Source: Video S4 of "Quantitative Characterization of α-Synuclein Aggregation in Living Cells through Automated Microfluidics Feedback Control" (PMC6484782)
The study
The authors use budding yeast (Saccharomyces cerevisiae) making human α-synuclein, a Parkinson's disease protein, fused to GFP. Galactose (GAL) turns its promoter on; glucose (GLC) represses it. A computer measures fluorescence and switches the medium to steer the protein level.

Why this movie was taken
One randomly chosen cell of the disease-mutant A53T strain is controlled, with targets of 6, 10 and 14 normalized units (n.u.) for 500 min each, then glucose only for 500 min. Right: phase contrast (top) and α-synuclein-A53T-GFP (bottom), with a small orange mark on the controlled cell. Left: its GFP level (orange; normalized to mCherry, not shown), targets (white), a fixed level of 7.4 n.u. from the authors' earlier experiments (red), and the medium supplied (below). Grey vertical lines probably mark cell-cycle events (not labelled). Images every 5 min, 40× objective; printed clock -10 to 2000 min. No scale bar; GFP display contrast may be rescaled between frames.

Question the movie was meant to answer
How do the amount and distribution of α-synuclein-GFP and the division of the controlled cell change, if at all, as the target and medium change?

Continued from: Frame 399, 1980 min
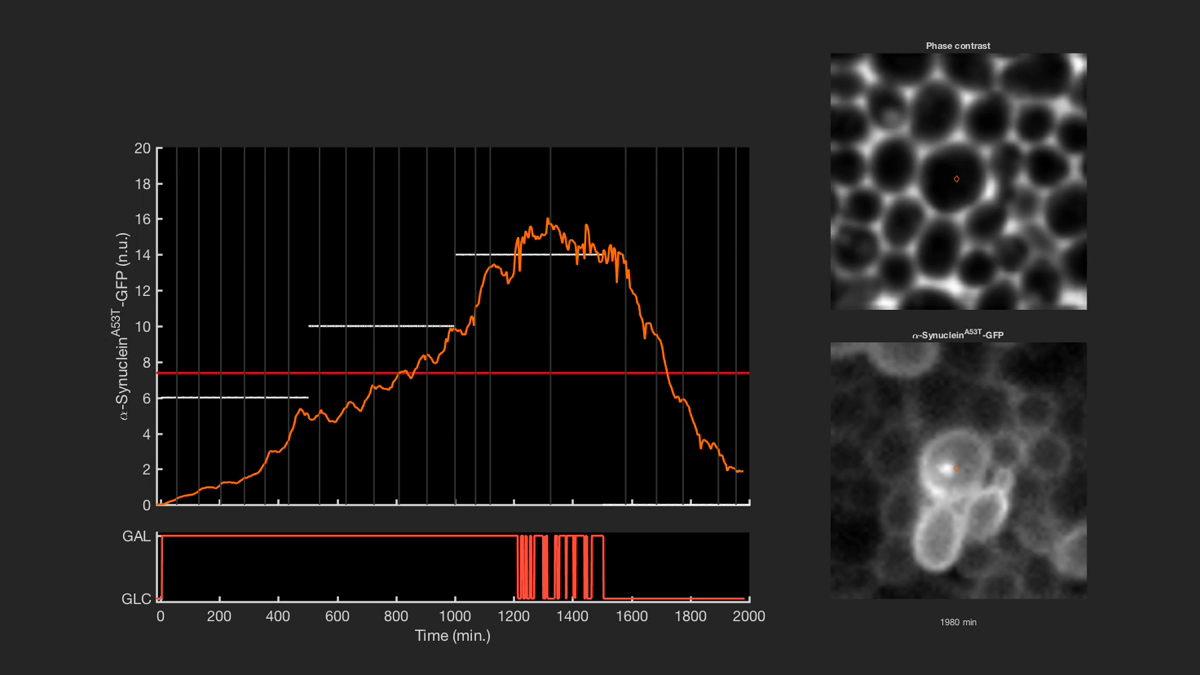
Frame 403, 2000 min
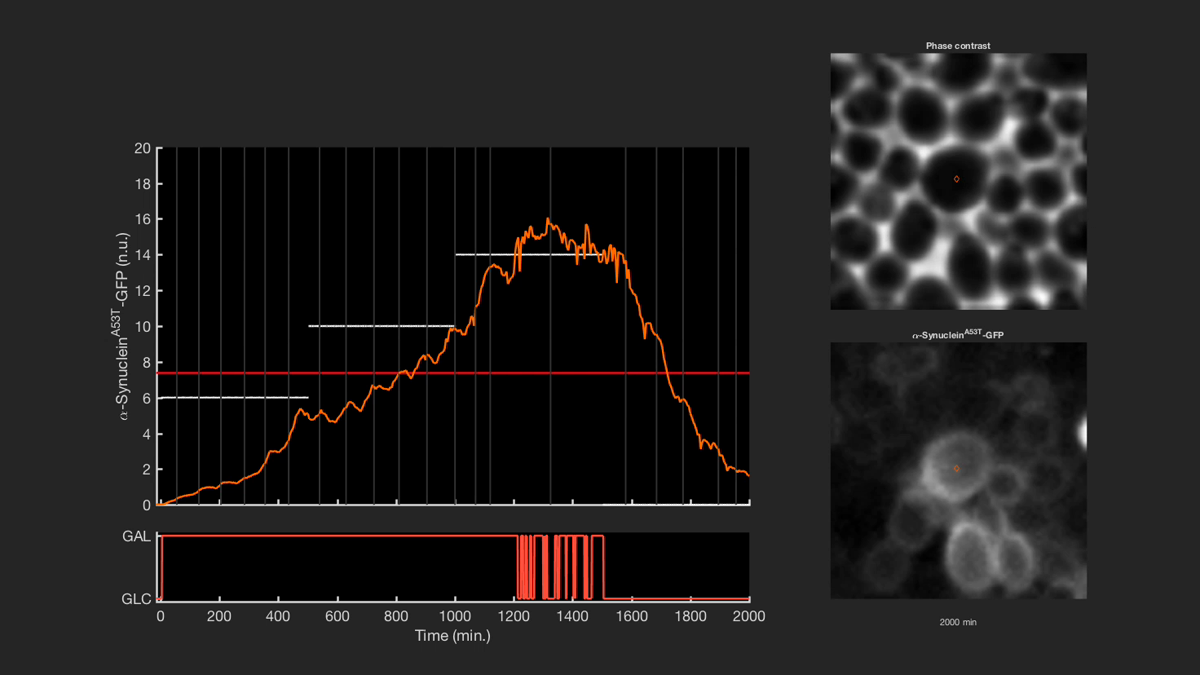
The controlled cell ends the experiment with little α-synuclein-A53T left and no distinct focus in view. In unbroken glucose the level slips from about 1.9 to 1.6 n.u., probably through continued dilution with the promoter repressed, perhaps helped by degradation. The compact focus disappears between 1980 and 1985 min, leaving only a brighter patch near the rim until about 1990 and then diffuse protein with a rim. That is abrupt for clearance and the total shows no matching step, so the focus probably moved out of the focal plane, as it seemed to before, though disassembly cannot be excluded. The dimming from 1995 min is largely display rescaling to a very bright edge cell.

The elongated neighbour pulls away by 1995 min, so if it is a daughter, it has fully separated. It shows a rim without a focus, giving no sign that it took the inclusion. No new cycle line appears.

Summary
Galactose switches on α-synuclein-A53T-GFP synthesis, glucose represses it, and growth, budding and probably degradation remove protein. The controlled cell starts near zero and receives galactose from about 5 min until 1210 min. Its level creeps to about 1 n.u. by 270 min, then climbs unevenly to 5.4 at 475, 7.4 at 825, 10 near 995 and 13.4 near 1115 min. It stays below the 6 n.u. target throughout that phase and reaches 10 only as that phase ends, because its output rises slowly under full induction. Alternating sugars then hold it around 14–16 n.u. Sustained glucose from about 1505 min leaves the level near 14 until 1570, after which it falls to 7.4 by 1725 and 1.6 by 2000 min. Protein is diffuse with a membrane rim early on. Faint puncta appear briefly inside the rim at about 705–745 min, lasting foci stand out from about 1065 min, and these merge and later dwindle. Lines probably marking bud emergence come every 70–105 min, with irregular short intervals near 1100, stretch to 205 and 255 min, then return to 60–120 min.

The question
Partly answered. Amount responds clearly but slowly: medium, rather than target, sets its direction, and only 14 n.u. is truly controlled (1210–1505 min). The 6 and 10 n.u. doses were not held, so their effects cannot be compared. Distribution changes from diffuse protein and rim (630 min), through transient peripheral puncta at 6–6.7 n.u. (705–745 min), to lasting foci at about 11 n.u. (from 1065 min). Four or five foci become three by about 1445 min, one by 1925 and none in view at 2000 min. These onsets bracket the fixed 7.4 n.u. level, but crowding and focus prevent fixing a threshold or proving clearance. Division slows between about 1120 and 1580 min and recovers in glucose. That follows high load but also sugar switching and age, so cause remains open. Another A53T cell, in the authors' companion control movie, also shows two gaps of about 155 min at 8–11 n.u. before shorter cycles return.

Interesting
1. Mother retention of foci. Buds that appear on the controlled cell near 1685 and 1785 min have rims but no clear foci, while the mother keeps three and then one or two. Mothers may keep inclusions and give daughters a cleaner start, as yeast does with an age-associated protein aggregate (PMC4635334). Confidence is moderate, since focal plane is uncertain and one larger touching cell has faint specks. Lineage tracking with z-stacks and a bud-neck marker would test it.

2. Division-limited clearance. The level begins falling about 65 min into glucose, near the line at 1580 min, so budding may dominate removal. The authors report the same for other cells in this study, with no measurable loss until budding after glucose. Confidence is moderate here, because residual mRNA and maturing GFP could also explain the delay. Arresting cells in glucose, with and without proteasome or autophagy inhibition, would separate dilution from degradation.

3. Divergent neighbours. In shared medium, some cells induce late and some carry bright puncta before the controlled cell does. Two become pale-centred, near 460 and 525 min, and fade to background by about 585–600 min, probably by dying. One had carried an edge spot, and the other is probably the controlled cell's own daughter. The variation is clear, but a link to dose is a guess. Tracking each cell's GFP with a viability dye, alongside GFP-only controls, would test it.

